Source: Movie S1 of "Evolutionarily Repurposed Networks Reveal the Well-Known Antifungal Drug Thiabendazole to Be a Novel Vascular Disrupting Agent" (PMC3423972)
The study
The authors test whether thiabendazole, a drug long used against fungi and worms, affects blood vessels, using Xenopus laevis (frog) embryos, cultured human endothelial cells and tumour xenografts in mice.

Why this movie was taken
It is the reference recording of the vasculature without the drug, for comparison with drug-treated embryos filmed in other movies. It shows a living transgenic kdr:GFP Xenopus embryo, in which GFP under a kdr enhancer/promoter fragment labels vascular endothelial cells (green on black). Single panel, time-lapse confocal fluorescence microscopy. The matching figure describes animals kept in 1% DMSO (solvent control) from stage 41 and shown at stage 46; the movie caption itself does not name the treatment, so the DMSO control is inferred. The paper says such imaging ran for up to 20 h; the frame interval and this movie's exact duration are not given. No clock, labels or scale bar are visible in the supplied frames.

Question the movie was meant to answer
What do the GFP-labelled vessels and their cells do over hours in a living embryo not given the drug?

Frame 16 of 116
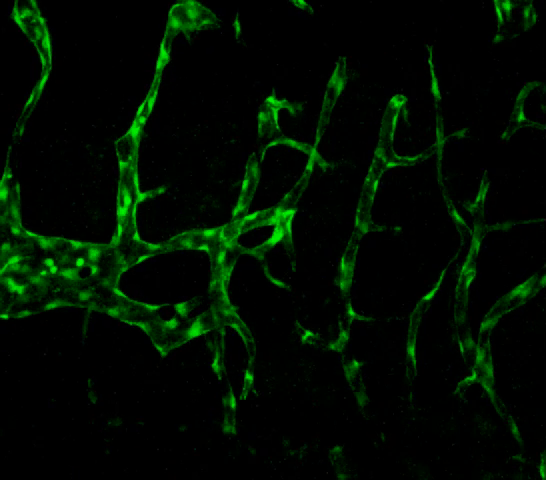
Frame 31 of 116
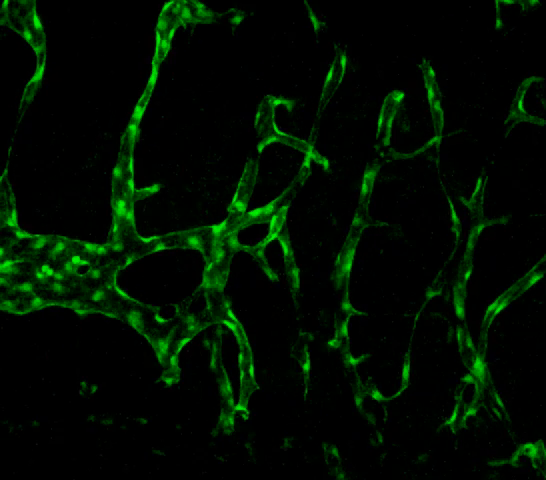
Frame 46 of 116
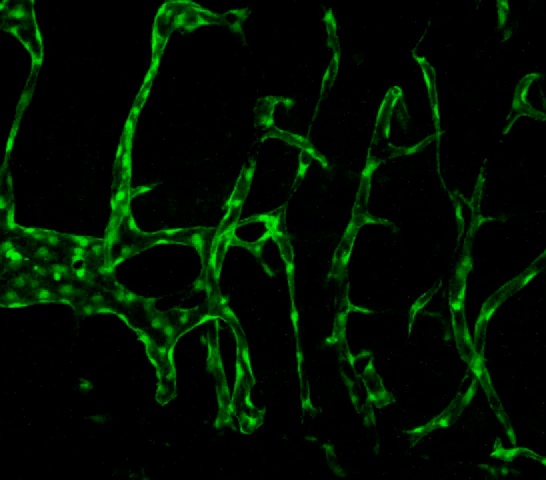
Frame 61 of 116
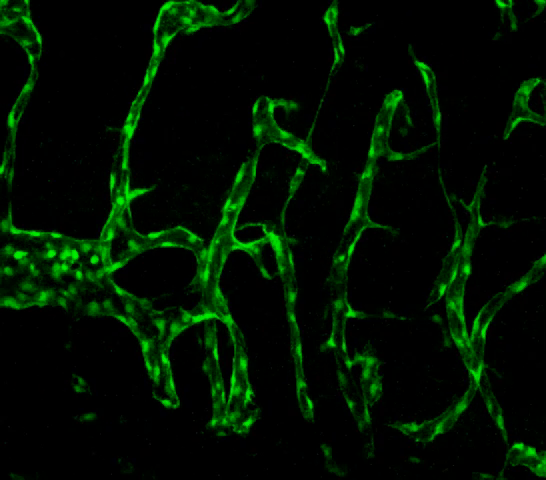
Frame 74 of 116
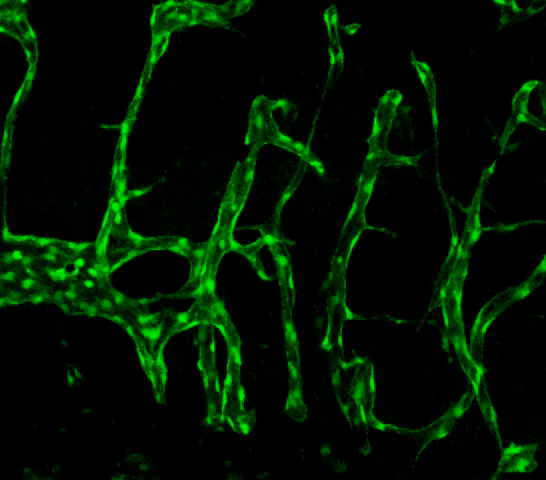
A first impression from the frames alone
One limb of a vessel thins to a thread as the opposite limb grows. Seen: the limb rising from the small loop is a real vessel in frames 1-27, then thins over about frames 31-46 to a thread, leaving its upper segment almost isolated. Over the same interval the limb descending from the same loop lengthens and then widens into a tube. Established: endothelial cells can leave regressing vessel segments and migrate into neighbours. Inference: cells may be transferred through the small loop from the regressing limb to the growing one, so pruning would supply the new vessel. The notes treat the two limbs separately and do not link them.

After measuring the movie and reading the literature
Frog vessel thins while the branch below grows
In one undrugged frog embryo a vessel branch shrinks to a thread while the branch below it grows, but no cell body is seen passing from one to the other during the thinning; the growing branch instead takes in a stray cell that appears to divide, and probably cells from a collapsing arm of the loop between them.

Three tests the proposal needs cannot be run here: nuclear tracking, photoconversion and blood-flow measurement. No second undrugged movie exists, so everything below is one event in one embryo.

The paired change is largely real. The oblique limb above a small vessel loop goes from tube to thread while the limb below grows. In the upper segment, GFP corrected for brightening falls from 284 (frames 1-10) to 48 (31-40), and the thread persists to the end. The lower segment narrows from about 7 to 3 pixels but widens again after frame 55, so that thinning is temporary. The descending limb had a stub from the start and was growing by frames 18-24, before the lower segment thinned. Nearby structures stay sharp, so focus is an unlikely cause.

The proposed transfer is not supported for the thinning interval. In a kymograph along the route, none of the cell bodies crosses from the oblique limb into the junction between frames 20 and 56, although the plot does show bodies passing from the junction downward. Upper-segment bodies move away. The one body beneath the cross-branch stays, rounds up at frame 53 and is followed by two, as in a division. Both threads fade for two frames and return on the same course, suggesting that one cell spanned them (inference). One earlier exception is possible: a streak at the limb's base enters the junction by frame 7 and a body leaves on that side at frames 15-24, its identity lost in between.

Other sources fit better. An isolated cell is joined at about frames 22-33 and appears to divide at 34-37. The loop's upper arm collapses over frames 38-50 as both its bodies enter the junction; two bodies later leave the junction into the limb and one stays. Against this, neither arm body could be followed unbroken, the junction had bodies of its own, and the limb was already nearly full length, so the arm could at most have helped it widen.

The paper shows the recording in Figure S7 without mentioning this in the passages read; Figure S8 concerns drug treatment. Cells leaving pruned segments for neighbours is established in zebrafish and mouse, including a regressing cell that later divides. This is a new case of a known kind, seen once in Xenopus. Photoconverting the loop arm and the oblique limb separately would decide the sources.

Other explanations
Reader's reading, cells pass from the oblique limb through the loop into the descending limb. For: overlap in time; 1 bright streak at the limb's base (y 198, f1-3) slides to y 204 at f5, merges with the junction cell by about f7, and 1 body leaves along the same outer edge at f15-24 (y 225 to 264). Against: it precedes the thinning, identity is lost for about 7 frames (the tracker lost it too), and 0 cross in f20-56. About 35% that one cell did so early; about 10% that transfer explains the thinning.

Limb leaves the imaged depth. For: projected image, slow drift. Against: sharp neighbours, bodies visibly separating. About 7%.

Cell death empties the limb. For: a round object near the top of the frame at f53. Against: no fragments seen in the limb; the rounded cell is followed by two. About 5%.

Growth by division and capture only, loop arm irrelevant. For; no arm body traced into the limb. Against: two bodies enter the junction and two later leave it. About 35%.

True severing of the threads at f53-54. Against: both reappear on the same course one frame later, which fits cytoplasm withdrawn during division. About 20%.

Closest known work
Nearest: PMC4401640 (opened by keyword): vessel regression as anastomosis in reverse, cells integrate into neighbours; its zebrafish movie shows a regressing cell that stays alive and later divides in two. Same: thinning without evident death, a surviving cell that divides. Differs: zebrafish and mouse, nuclear tracking.

PMC3419171 (opened by keyword): zebrafish midbrain loop segments pruned as cells move to adjacent segments, 37 of 45 nuclei. Same: a loop arm empties sideways. Differs: recipients are unpruned segments; flow measured.

PMC3795766 (opened by keyword): multicellular tube becomes unicellular, then detaches; most remaining cells go dorsally, into the ventral segment in 2 of 9 movies, some die.

PMC6294260 (opened by keyword): flow drives cells along intersegmental vessels; dorsal exit without thinning.

PMC7619237 (opened by keyword): elongated endothelial tip cells can keep their shape through division; differs in that the cell body here rounds.

PMC4610218 (search abstract only): division in endothelial sprouts.

Left as new: the sequence in one Xenopus larva only.

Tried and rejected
Drift, saturation and repeated-frame checks: nothing explains the thinning. GFP totals cannot test transfer alone, since brightness rises about 1.9-fold; used after normalising. Nearest-peak tracking of the two arm bodies converged on one and lost it at f46-52; the early streak was lost by f7. Blob detection added on re-check: shows 2 arm bodies reaching the junction and 2 bodies leaving it later, but also weak bumps, so its counts (descending limb 3-4 at f1-21, 7 at f31, 9-11 at f46-76, 7-11 later) are not cell counts, and it finds 3 bumps in the lower segment at f61. Arm widths include two overlapping strands before f46, and late ones (f92-116) are contaminated by the neighbouring vein, so "18 to 3 px" overstates the loss of a single tube. Literature searches for Xenopus vessel regression imaging and pruning feeding a sprout gave no direct match in ten or fewer searches.

